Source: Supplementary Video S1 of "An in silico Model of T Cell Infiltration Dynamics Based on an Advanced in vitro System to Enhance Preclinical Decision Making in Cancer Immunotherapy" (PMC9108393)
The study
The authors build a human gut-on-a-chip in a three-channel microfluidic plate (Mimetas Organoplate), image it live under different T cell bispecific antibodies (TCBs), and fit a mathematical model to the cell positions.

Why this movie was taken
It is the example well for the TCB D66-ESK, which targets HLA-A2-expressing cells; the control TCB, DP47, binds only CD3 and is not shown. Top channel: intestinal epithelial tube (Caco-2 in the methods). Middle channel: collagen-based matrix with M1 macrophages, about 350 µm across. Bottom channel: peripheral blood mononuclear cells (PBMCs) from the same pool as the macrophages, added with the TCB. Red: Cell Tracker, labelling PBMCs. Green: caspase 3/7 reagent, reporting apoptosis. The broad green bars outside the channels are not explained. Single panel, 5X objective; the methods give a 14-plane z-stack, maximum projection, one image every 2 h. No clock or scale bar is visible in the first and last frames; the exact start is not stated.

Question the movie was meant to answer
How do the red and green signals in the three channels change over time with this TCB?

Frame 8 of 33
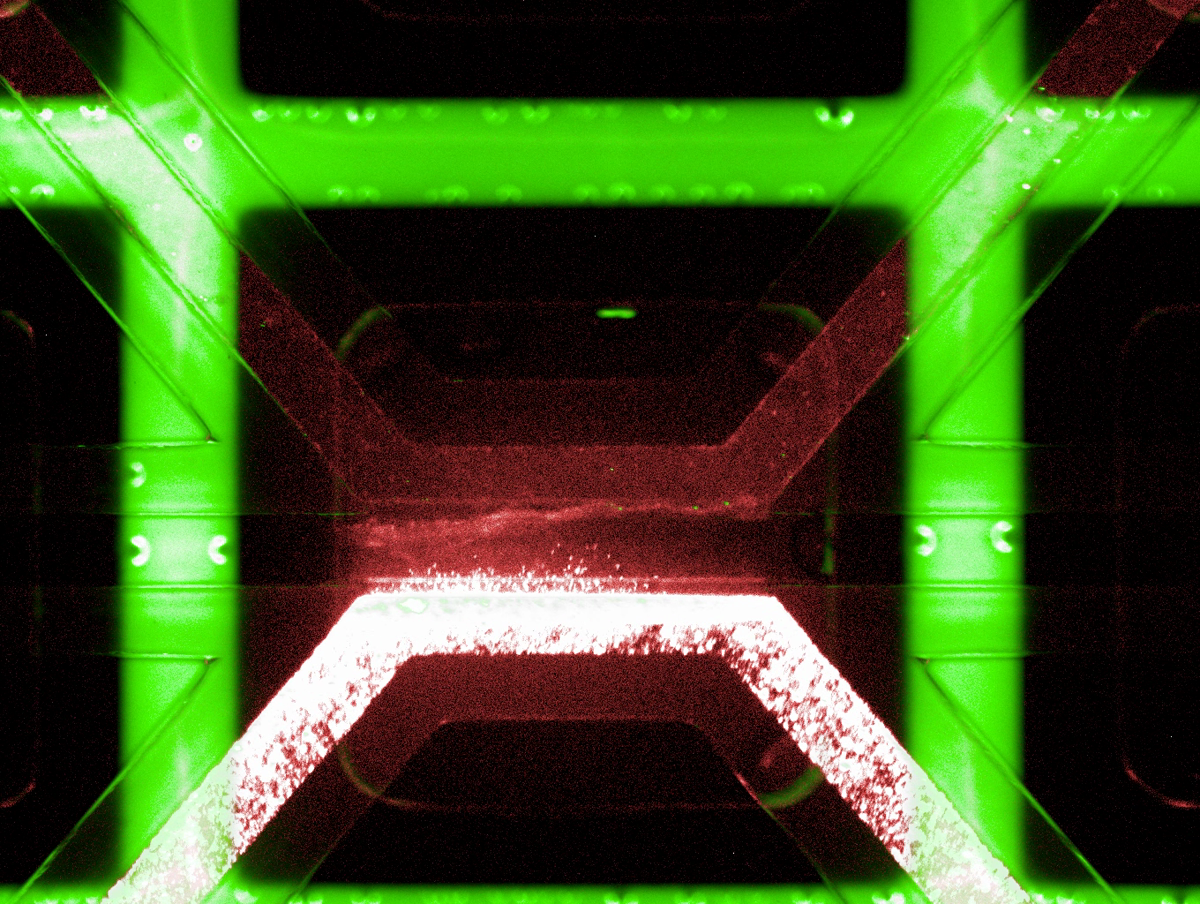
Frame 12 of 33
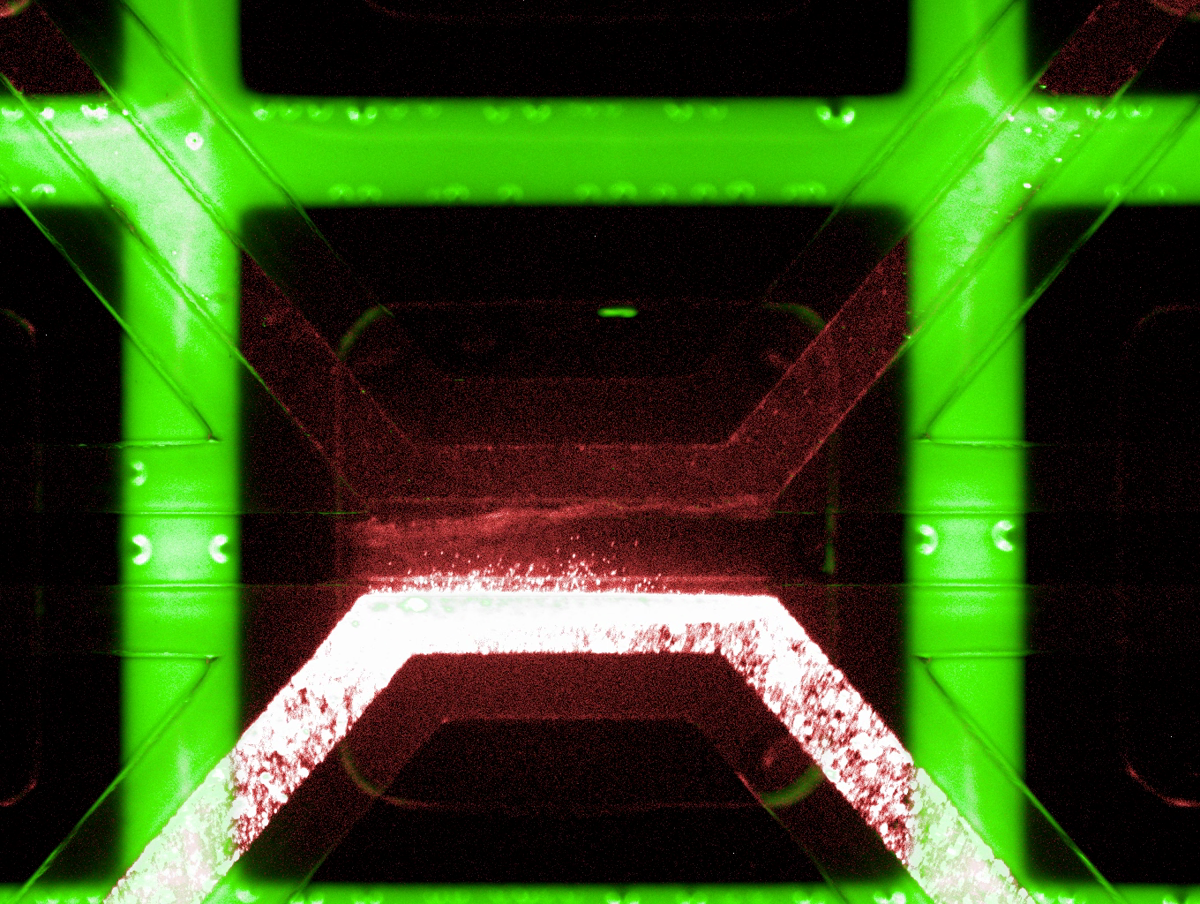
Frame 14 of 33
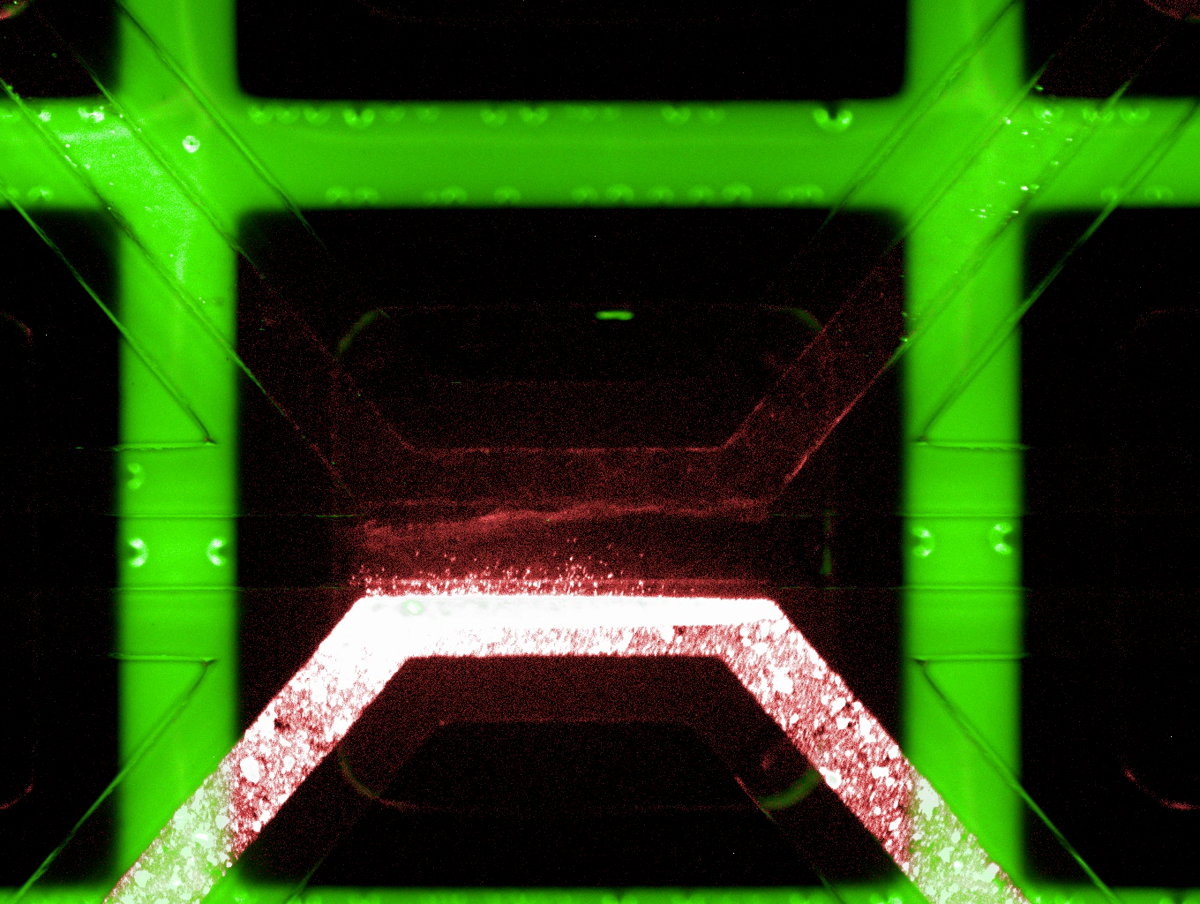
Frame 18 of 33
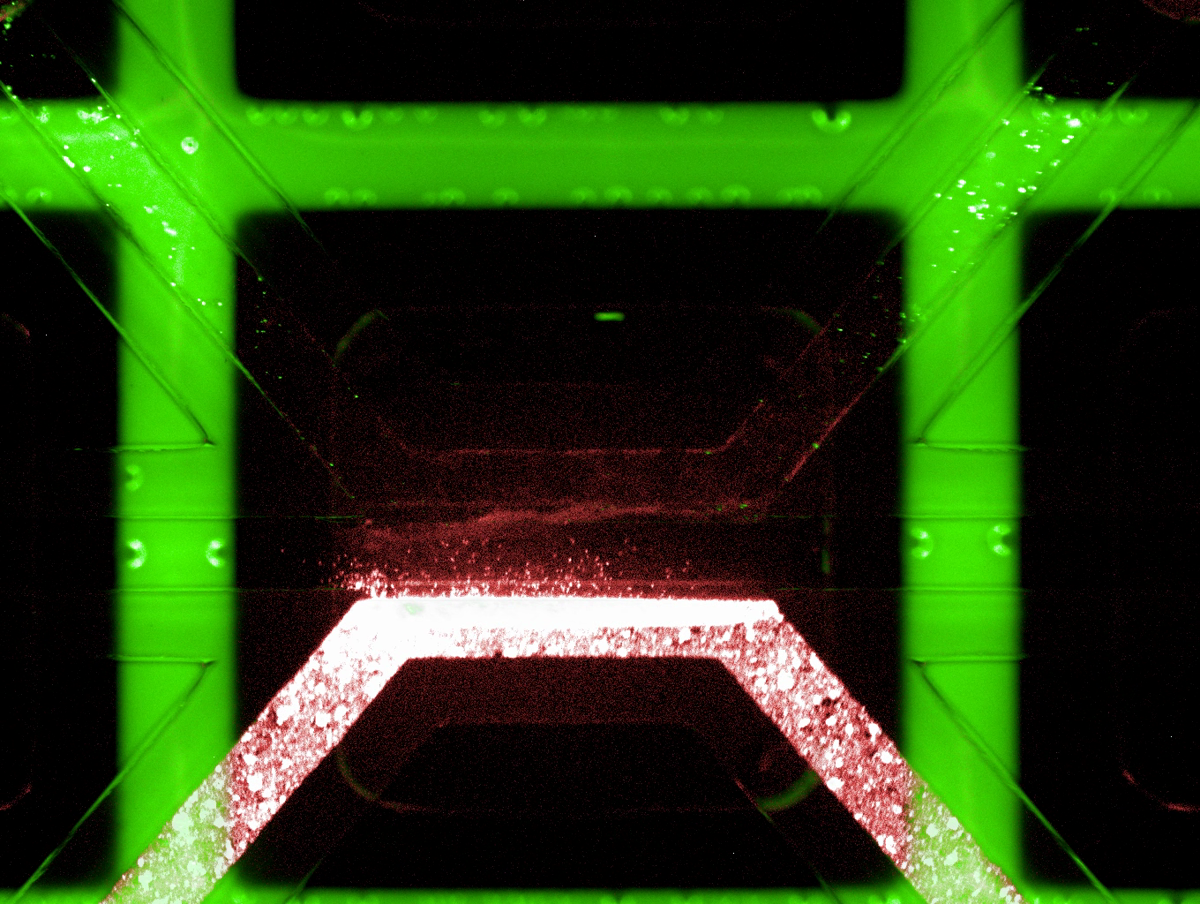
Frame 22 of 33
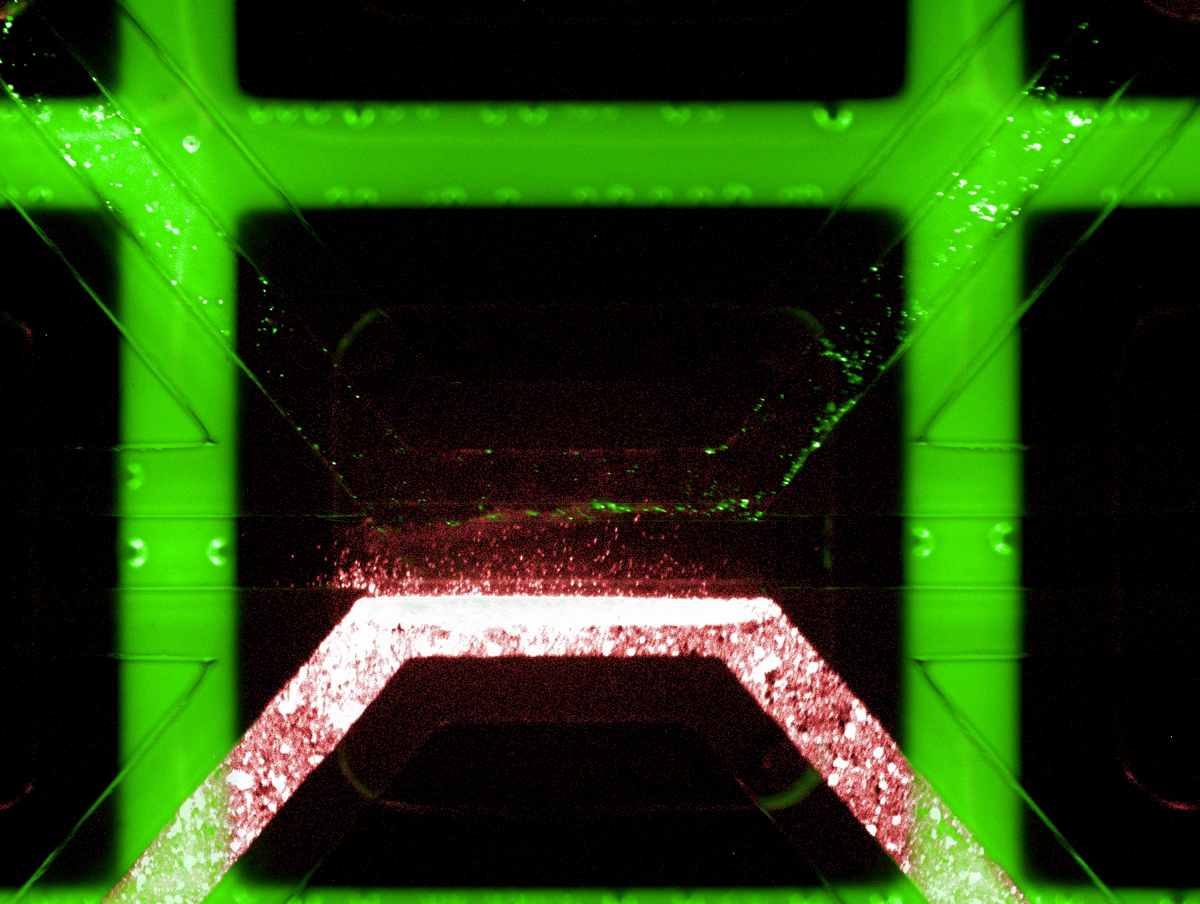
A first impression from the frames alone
Epithelial apoptosis starts in the outer arms and spreads inward, ahead of the immune front. Seen: caspase 3/7-positive bodies persist and multiply at the far right arm, spread down both arms by about frame 18, and reach the gel-facing wall by frame 22. Labelled PBMCs are still mostly in the nearer half of the matrix when the arms begin dying. Known: contact killing through a TCB needs T cells next to targets. Inference: a soluble factor, inlet-related stress (nutrients, evaporation, poor attachment), or T cells that are unlabelled or entered another way could start the death. If so, scoring death against distance from the gel would misread the killing route. Haze over the far left arm before frame 14 limits timing there.

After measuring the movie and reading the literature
Scattered gut-cell death leads in chip arms
In one gut-on-a-chip well, scattered dying bodies multiply in the outer arms of the gut tube two to three frames before the main tube, but the mass death that follows is not a wave from the arms, and with no control showing the arms the cause is untested.

In this chip a gut epithelial tube lies along a collagen gel and continues into arms that lead to access wells. PBMCs and the TCB start on the far side of the gel. If T cells must touch their targets, the gel-facing wall should die first. The first reader saw the arms dying first.

What is missing comes first: there is one well, and no control movie shows the arms. Cause cannot be tested here.

What is seen supports a narrower claim. In arm stretches outside the bright plastic bars, the outer arms hold 13 caspase-positive objects at frame 18 against 2 in a main tube 2.7 times larger. The direction is the same for six of six threshold settings. The lead is short: 8 against 1 at frame 16, 18 against 19 at frame 20. Controls without tissue give none.

Three measurements go against the wider claim. First, before frame 14 those stretches show no arm excess: at frame 7 the main tube has 5 bodies, the outer right arm none, the outer left arm one. The early start rests on three fixed bodies under the right bar, followed by hand from frames 2-7. A haze clears at frame 14 with a step in brightness and position, so part of the sudden rise is better visibility. Second, nothing sweeps inward: the outermost right bin is later than its neighbour, and the inner left arm reaches 2% only at frames 23-24, after the gel wall's 17-22. Third, the right corner of the gel wall starts with the arms and reaches 10% before any arm bin.

Labelled PBMCs do not explain the arms: strict counts there are 0-4 through frame 23. A few have reached the tube-side part of the gel by frames 10-14. Near the right corner none is seen close to the wall at frames 10-22, but some lie deeper, and the wall-wide test is underpowered.

I infer scattered local death, from culture or handling, plus a later mass death by T cells and TCB. The DP47 crop, with green by 12 h, supports background death. Three bodies precede the step, so handling is not the whole story. Bystander cytokines are the main rival: the nearest paper shows them for a bispecific, with no significant effect at 300 um. Cytokines alone left Caco-2 morphology unchanged in this plate.

The paper crops out the arms and plots only PBMCs; the supplement adds numerics. I found no report of this order. It is a caution for scoring such chips, not evidence of a new killing route.

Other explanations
A. Soluble IFN-gamma/TNF from TCB-activated PBMCs kills epithelium without contact (about 0.2). For: gel-wall timing does not track local PBMC number, and the right corner starts with no labelled PBMCs near the wall; bispecific bystander killing by these cytokines is published; the burst is late and shared by both arms. Against: in that paper no significant killing at 300 um, and the far arms lie farther (scale is inference); a source at the gel should reach inner before outer arms, but the inner left arm is late in amount; days of IL-1beta/TNF/IFN-gamma left Caco-2 morphology unchanged in the OrganoPlate while reducing barrier function. Untested: cytokine block.
B. Unlabelled or dim T cells, or PBMCs arriving through the wells (about 0.1). For: label fades; arms hazy before frame 14. Against: strict red-spot counts in the arms are 0-4 through frame 23 and rise later with saturated green; unused channel 0. Untested: CD3 stain.
C. Detection bias as the whole account (about 0.15). For: bright pedestal under bars, noise drop at frame 14, and no arm excess before frame 14 where bars do not interfere. Against: frame-18 excess holds in dark regions in 6 of 6 settings.
D. Carried-in debris: rejected for the three tracked bodies; possible for transient ones.

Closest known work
Nearest: PMC11967296 (opened by keyword): CD3xHER2 bispecific and resting T cells kill HER2-negative tumoroids through IFN-gamma/TNF without T cells accumulating there. Same: bispecific, matrix, death away from contact. Differs: reach 200-250 um, none significant at 300 um; no tube or arms. Left as new: only the place and order of scattered caspase signal in one OrganoPlate tube; no new mechanism is shown.
PMC11087266 (opened by keyword): TCB-treated intestinal organoids with PBMCs, caspase-3/7, early TNF/IFN-gamma, later granzyme B matching apoptosis. Differs: no channel geometry or onset map.
PMC8373379 (opened by keyword): TCB organ chips, Cell Tracker PBMCs and caspase-3/7 at 24 and 48 h. Differs: no onset along the channel in passages read.
PMC6888156 (opened by keyword): Caco-2 tubes in the 3-lane OrganoPlate under IL-1beta/TNF/IFN-gamma. Differs: no T cells, no arm data found.
Searches on inlets, OrganoPlate and gut-chip apoptosis gave no match by title or abstract; the search covers open papers only.

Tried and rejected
Top-hat counting under the bars before frame 14: picks up moulded bubbles and haze; only 2-6 of 17-34 objects per frame in frames 1-12 match a frame-18 body. Replaced by a blob filter with hand-checked positions and dark regions.
First red-spot count in the arms: haze noise; replaced by a noise-scaled count with unused-channel control.
Region beyond the right bar: baseline raised by channel edges, not used.
A second green measure at threshold 25 gave false early objects in the hazy main tube (28 at frame 2), so its early frames were ignored.
Arm excess before frame 14: not supported in dark regions.
Inward wave: rejected. Labelled PBMCs leading the arm death: not supported. PBMC number explaining wall timing: no relation, weak power.

